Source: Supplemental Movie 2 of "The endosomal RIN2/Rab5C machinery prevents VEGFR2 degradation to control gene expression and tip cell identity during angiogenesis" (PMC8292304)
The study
The authors ask what the early endosomal GTPase Rab5C and its activator RIN2 do in VEGF receptor 2 trafficking, VEGF signalling and blood vessel sprouting, using human endothelial cells and zebrafish embryos.

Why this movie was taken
It follows the forming intersegmental vessels (ISVs) in a living Tg(kdrl:GFP)s843 zebrafish embryo, in which all vascular endothelial cells express GFP (shown here in greyscale). The embryo was injected with a rab5c ATG morpholino, which blocks rab5c translation; Supplemental Movie 1 is the Control-morpholino counterpart. Single-panel confocal time-lapse, started at 20 hours post-fertilization, one frame every 15 min. The caption says 6 h, but the file has 36 frames and its printed clock appears to run from 0:00 to 8:45 (h:min). Scale bar 10 µm. The movie was identified by file order and timing; the treatment is not printed in the frames.

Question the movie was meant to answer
How do the ISVs develop over time in an embryo injected with rab5c morpholino, compared with a control embryo?

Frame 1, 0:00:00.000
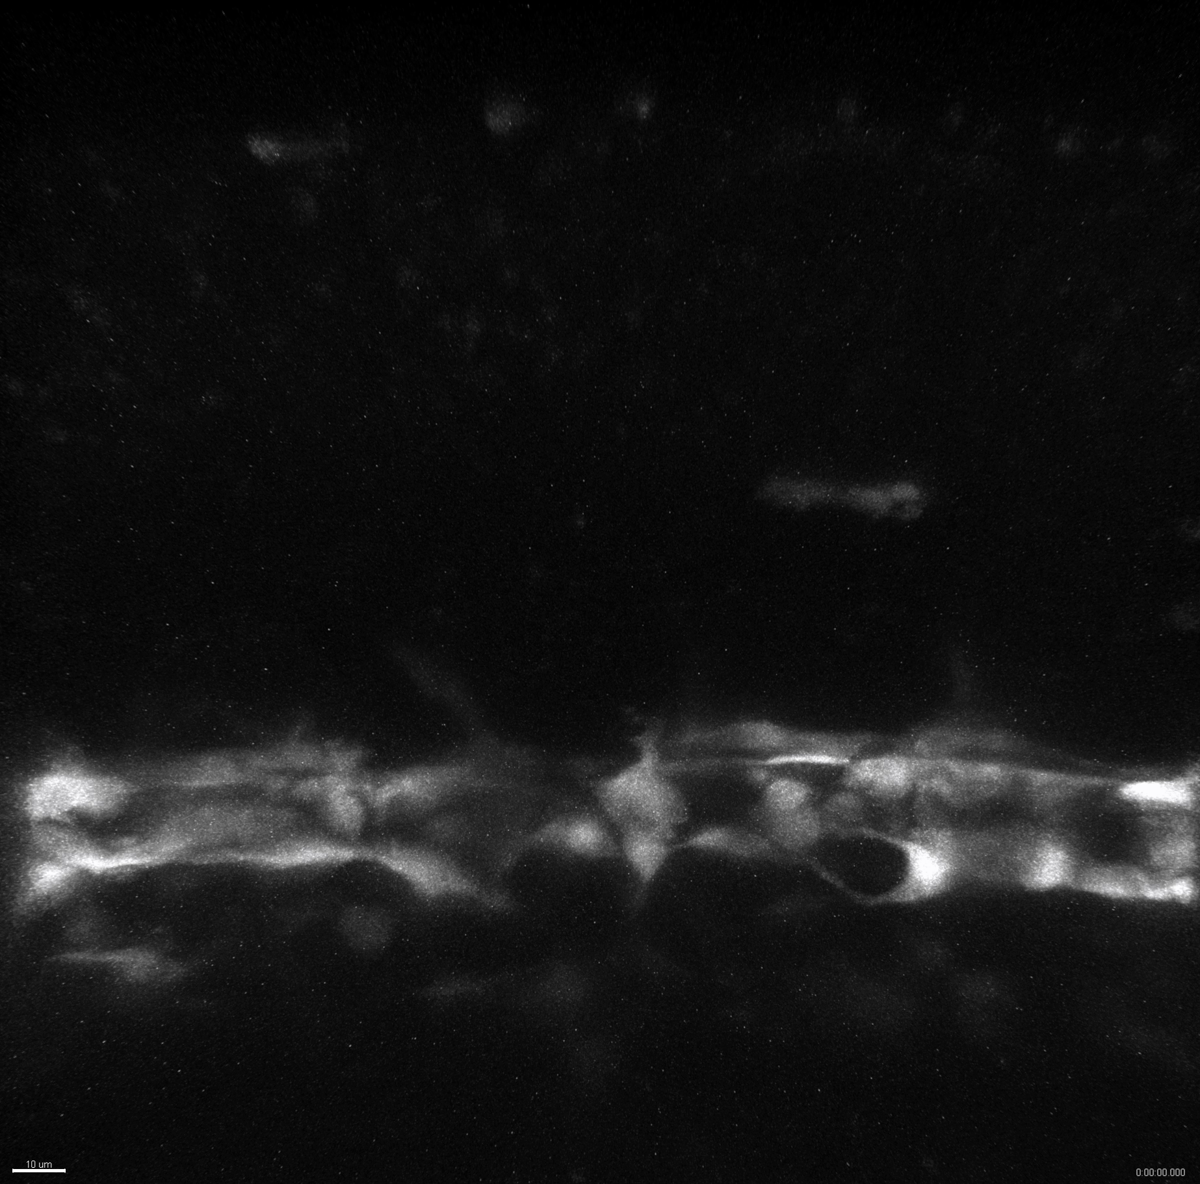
The trunk endothelium of this embryo is at the very start of intersegmental sprouting. The brightest GFP-positive cells form the axial vessel cord, mainly the dorsal aorta, with the developing cardinal vein probably just ventral to it. Normally, Vegfa from the somites activates VEGF receptors on aortic cells. Some become migratory tip cells, while Dll4–Notch signalling restrains their neighbours. The tips climb between somites, trailing stalk cells, and join above the neural tube as the dorsal longitudinal anastomotic vessel.

The experiment tests how far this climb depends on Rab5C. This GTPase, activated by RIN2, acts at early endosomes, where internalized VEGFR2 can keep signalling or be sorted for recycling or degradation. Losing it could therefore weaken VEGF responses, or prolong them if receptor breakdown slows.

At this moment the axial cells already line dark, lumen-like spaces, though the cord is uneven and still being assembled. Its dorsal edge carries only a few short, faint protrusions, the longest slanting roughly 15–20 µm into the trunk, so no vessel has yet crossed the somites. The dim, isolated cells at mid-trunk and along the back have no visible link to the aorta and may not be endothelial. The control embryo in Movie 1, with the same nominal start at 20 hpf, already has sprouts about 45 µm tall. This embryo is therefore behind, but delay after Rab5C loss, a younger embryo and a more posterior level cannot be told apart from one frame.

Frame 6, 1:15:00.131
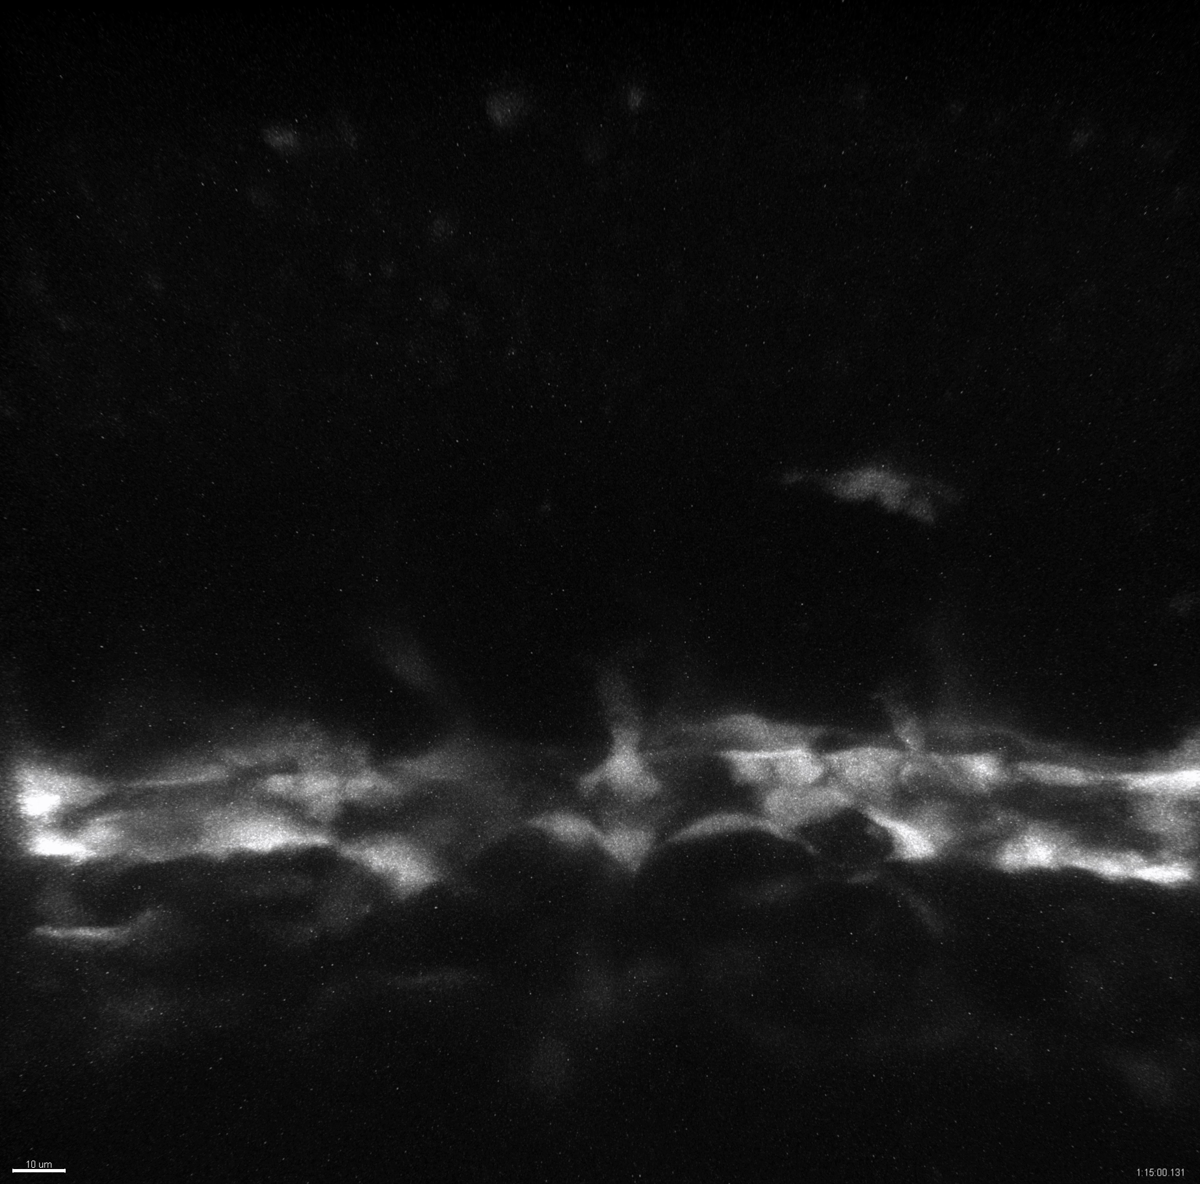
Two aortic endothelial cells have begun tip-like behaviour, so sprouting can start in this morpholino-injected embryo. The mid-field cell that spanned the cord as a spindle now sends a broad process about 15 µm dorsally, mostly built over the later part of the interval. Its body has narrowed in the middle, with much of its GFP gathered at the sprout base, as if cytoplasm is being drawn upward. A second, thinner protrusion has emerged from the dorsal wall nearby, reaching about 10 µm. This pattern fits VEGF-driven, actin-based extension. The slanting sprout seen at the start has barely advanced, so the sites are not synchronous.

The cord is also rearranging: the round space below the second sprout has shrunk and lost its smooth rim, probably as neighbouring cells shift during lumen assembly. The isolated mid-trunk cell changes shape and extends processes while remaining detached, suggesting a motile cell rather than a sprout. Whether this pace is slow needs the control.

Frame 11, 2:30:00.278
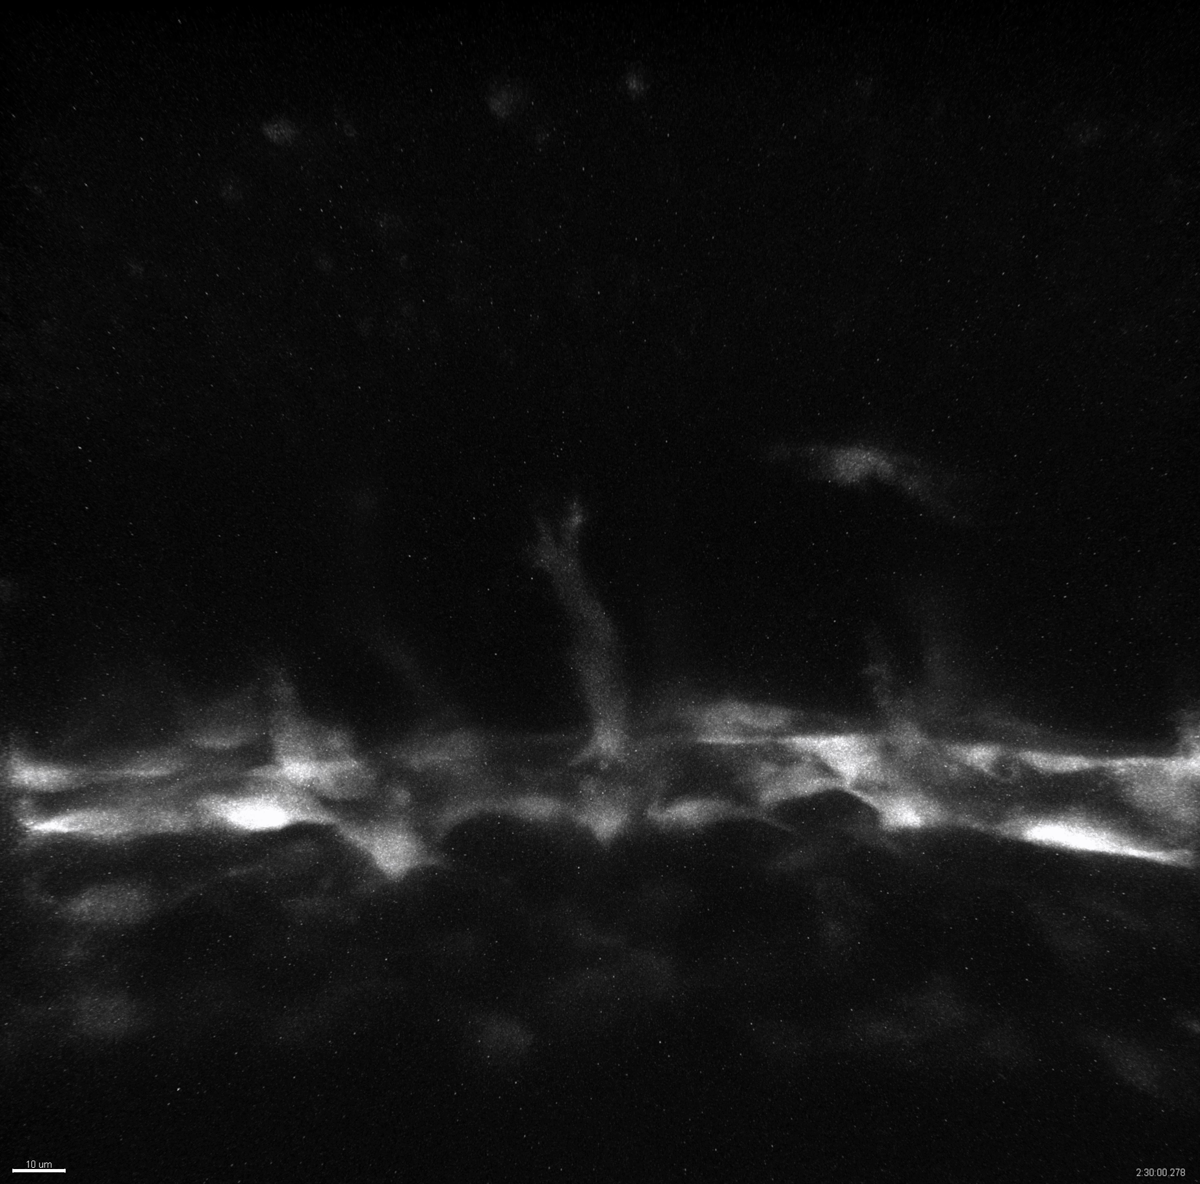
One tip cell has committed to the climb, so an endothelial cell in this morpholino-injected embryo can invade between the somites. The mid-field sprout lengthens from about 15 to 40–45 µm, fastest in the second half of the interval, and ends in a forked tip. The fork suggests actin-rich protrusions probing for VEGF and matrix cues. The bright cytoplasm pooled at its base has thinned as the shaft extended, so the cell has probably moved largely out of the aorta while staying attached to it.

Its neighbours lag. A new stub of roughly 15 µm rises from the aorta on one side, while the thin sprout on the other wavers with little net advance. These sites lie about 50–60 µm apart, consistent with successive somite boundaries. The faint slanting sprout, off that spacing and out of focus, may belong to the opposite flank.

The round space in the cord regained a smooth rim midway, so its earlier shrinkage was transient. Uneven advance could reflect Rab5C loss or ordinary asynchrony.

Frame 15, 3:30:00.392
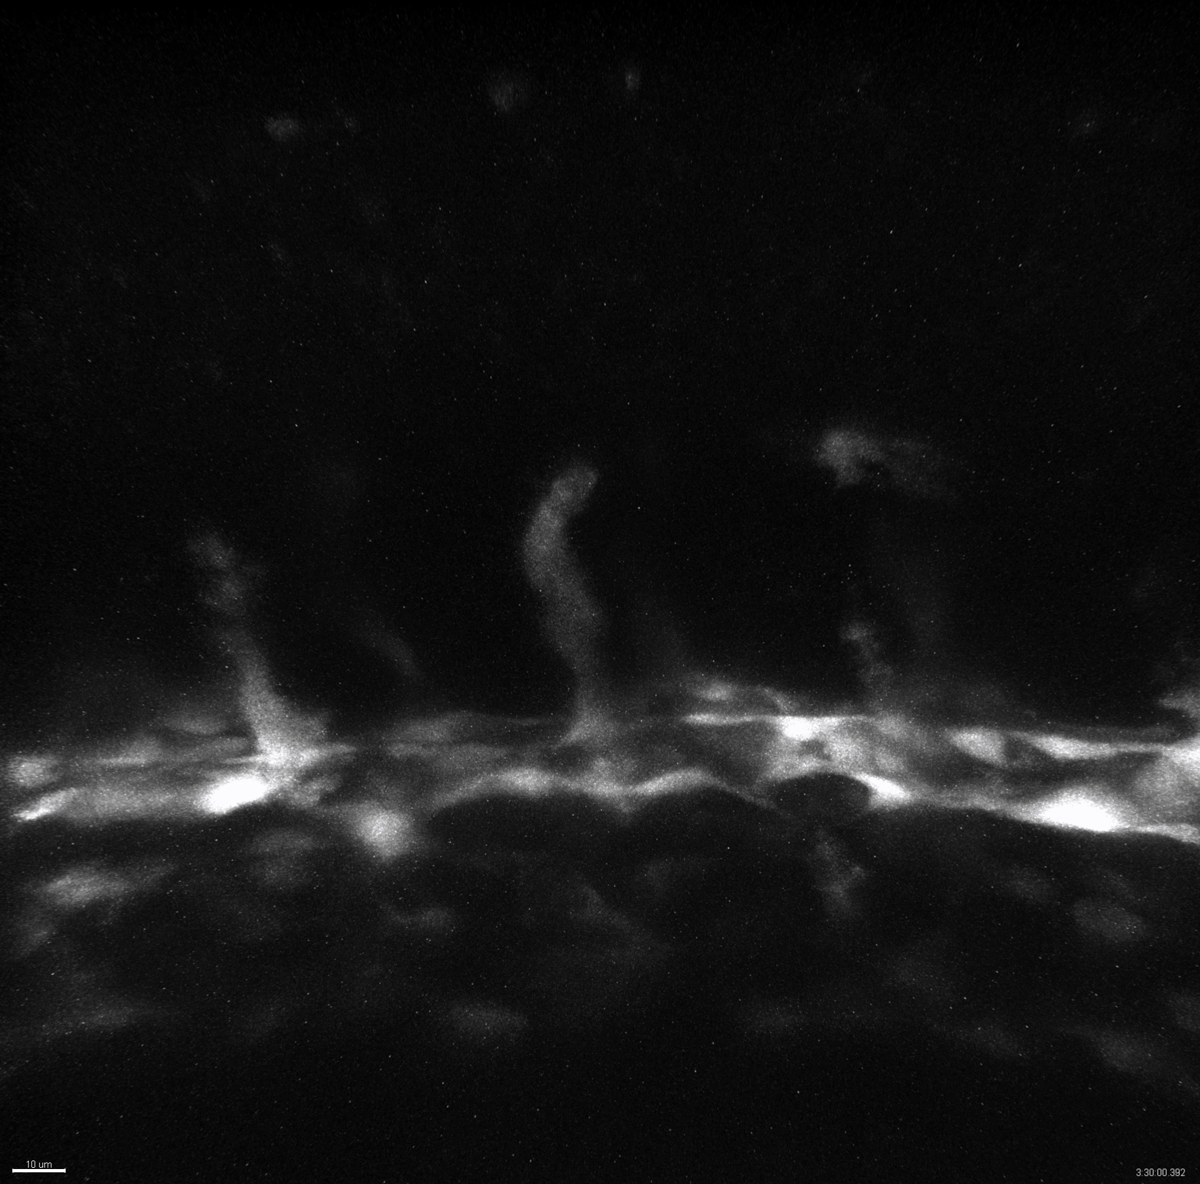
Leadership in the climb has shifted: the mid-field sprout slows while its lagging neighbour on one side accelerates. The mid-field sprout gains only about 6 µm, reaching roughly 50 µm. Its forked tip becomes blunt and bent and its shaft thickens above a narrow neck at the aorta, so the cell body is probably catching up with its leading edge. A slowdown here may be normal. In wild-type embryos the leading cell typically divides on reaching the horizontal myoseptum, and one daughter continues dorsally (PMC8412281). Control sprouts in Movie 1 stay at a similar height, about 45–54 µm, for at least three hours. Weaker VEGFR2 signalling is an alternative.

The neighbouring stub grows from about 15 to 35 µm, mostly in the second half hour, so delayed sites can still extend quickly. The sprout on the opposite side remains thin and patchy at about 15 µm, reshaping its protrusions without net advance. A further short sprout at the field edge keeps the one-per-somite spacing, suggesting that site patterning is intact. The aortic cord stays connected, and the mid-trunk cell rounds up, still detached. Whether the stalled site reflects Rab5C loss remains open.

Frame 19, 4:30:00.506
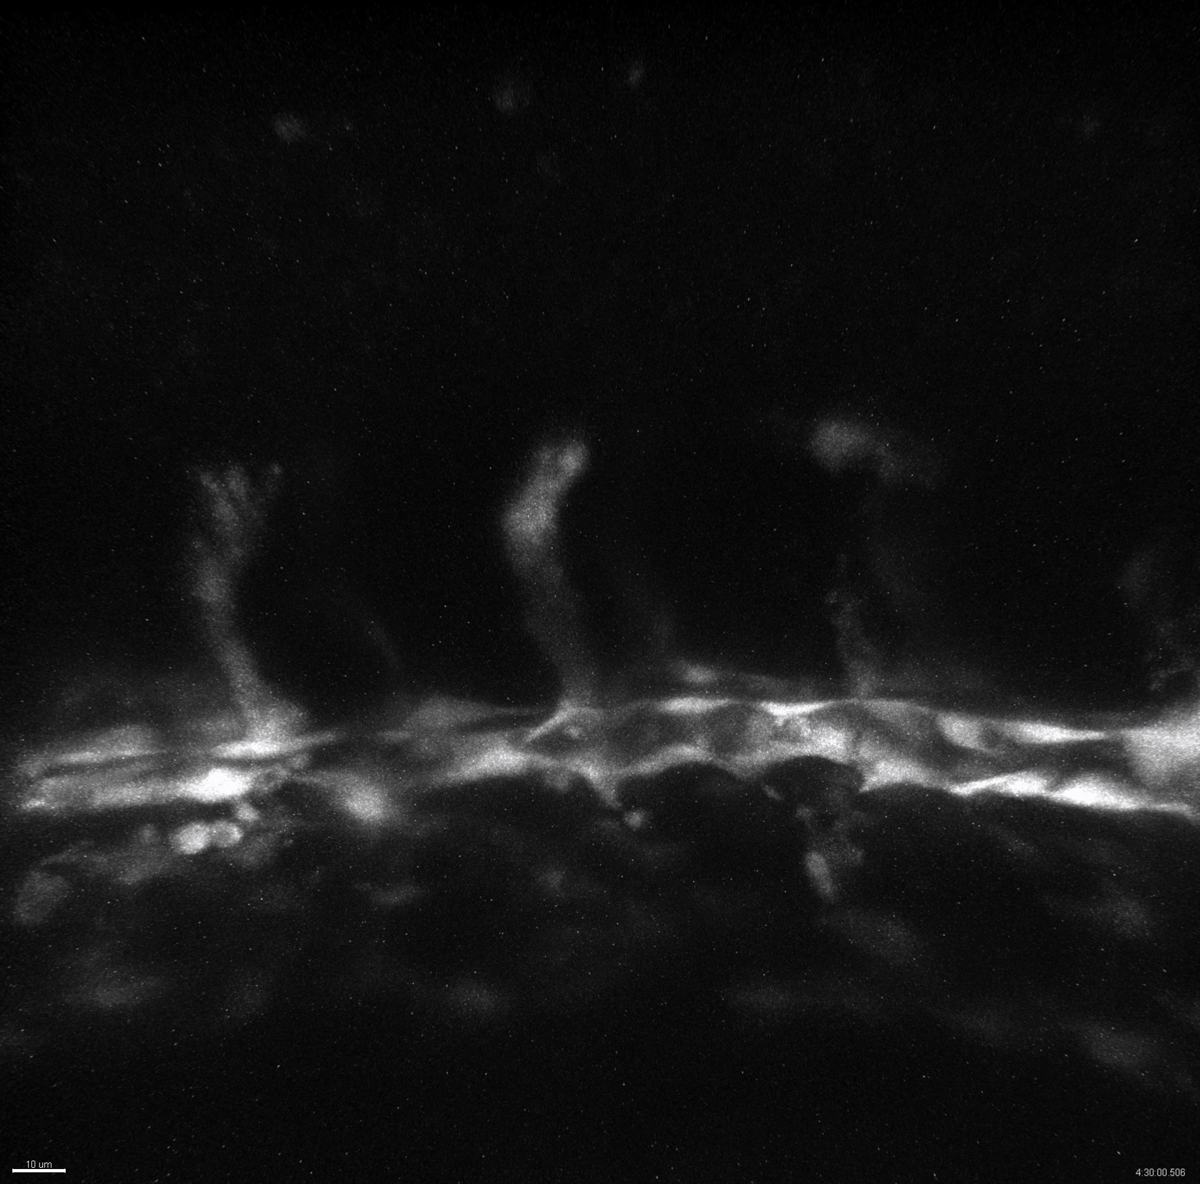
The sprouts are converging on similar heights, because the leading vessel has stalled while its neighbour catches up. Measured from the aorta, which itself drifts a few micrometres dorsally, the mid-field sprout stays near 50 µm. Its GFP shifts into a thicker distal portion above a dimmer shaft, so the tip-cell body has probably moved up without its front advancing. The neighbour grows from about 35 to 47 µm, nearly all in the first half hour, and its tip fans into several fine protrusions. It can clearly still explore its surroundings. A shared pause near the myoseptum fits this convergence, but weaker VEGF signalling could also stall the leader. The thin sprout on the other side gains only a few faint micrometres.

Below the neighbour's base, the brightest cell of the aortic floor widens at about 4:00. Fifteen minutes later a bright body lies about 9 µm beneath it, and by 4:30 three rounded bodies sit there while a bright cell remains in the floor. This could be division, shedding of a cell, or the start of fragmentation; the cell is too bright in the display to resolve which. Near the third site, processes now cross the round space, and bright bodies appear beneath the aorta there too. These could be ventrally migrating venous cells, blood-lineage cells or dying fragments.

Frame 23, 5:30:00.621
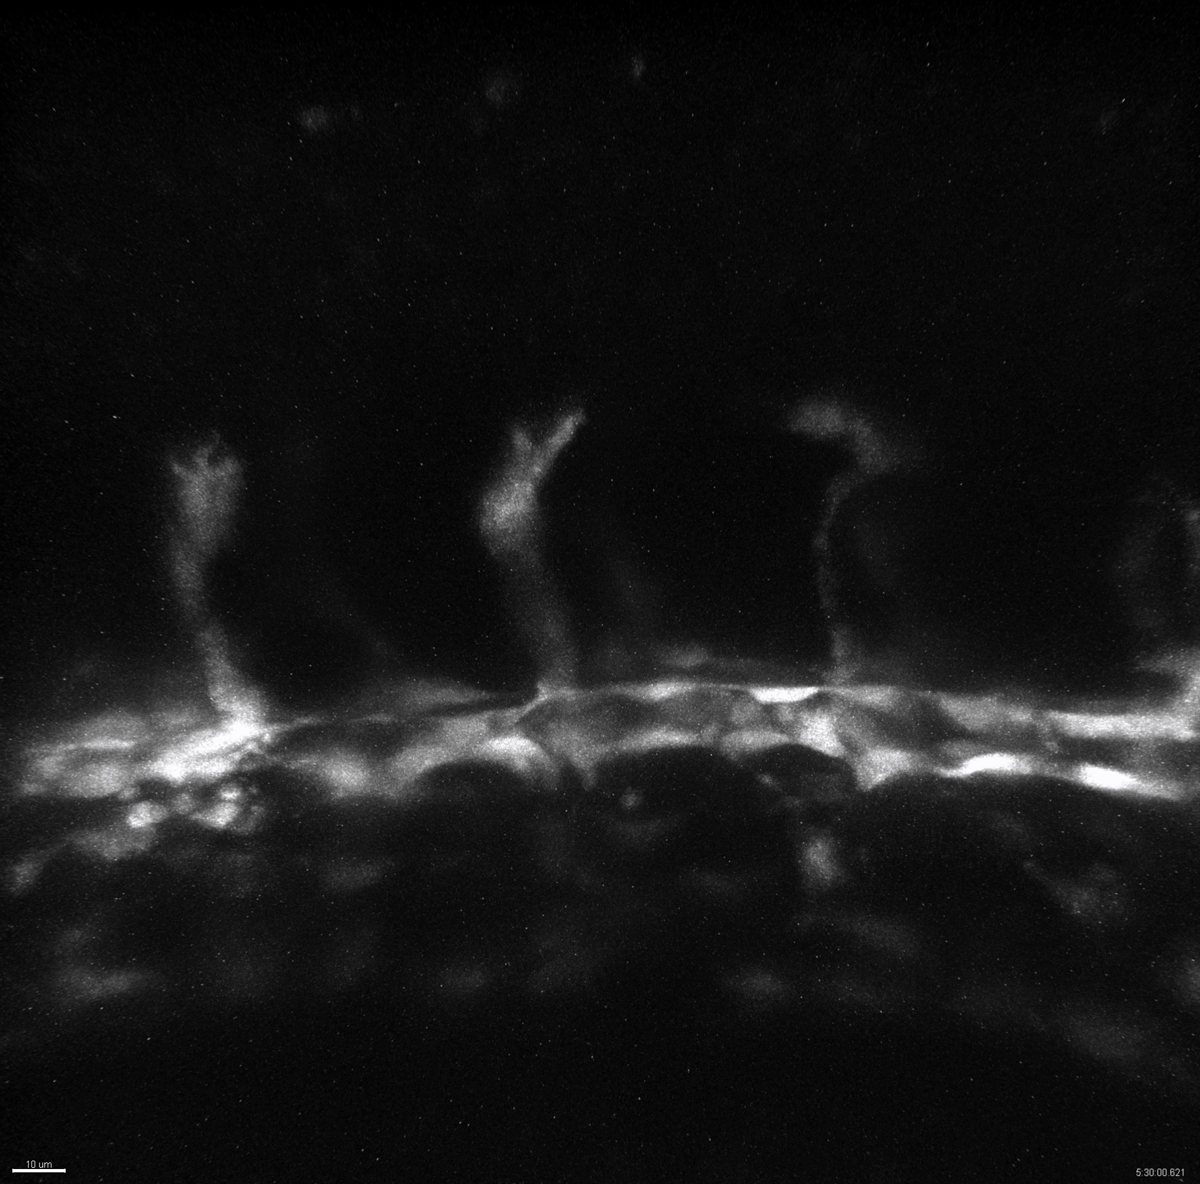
The third site is now building a full-height connection, while the two established sprouts mostly probe rather than climb. Its thin, patchy process becomes a continuous strand about 40 µm tall, already faint early in the hour, that curves up to the mid-trunk cell. This weakens my earlier reading of that cell as detached: it may be the sprout's tip cell on a dim tether, or a separate cell the process has reached. Overlap in depth could also mimic contact.

The two established sprouts gain only about 3–4 µm each, both ending near 50 µm. The mid-field tip opens into two unequal prongs above a swollen cell body, and its neighbour keeps a crown of fine protrusions, so guidance sensing remains active during the slowdown. A normal pause near the myoseptum still fits, because the leader has slowed for only about two hours, less than the three or more that control sprouts spend at this height.

Beneath the neighbour's base, bright bodies reorganize into a cluster of pieces mostly under 5 µm, favouring blebbing or dying fragments over intact migrating cells.

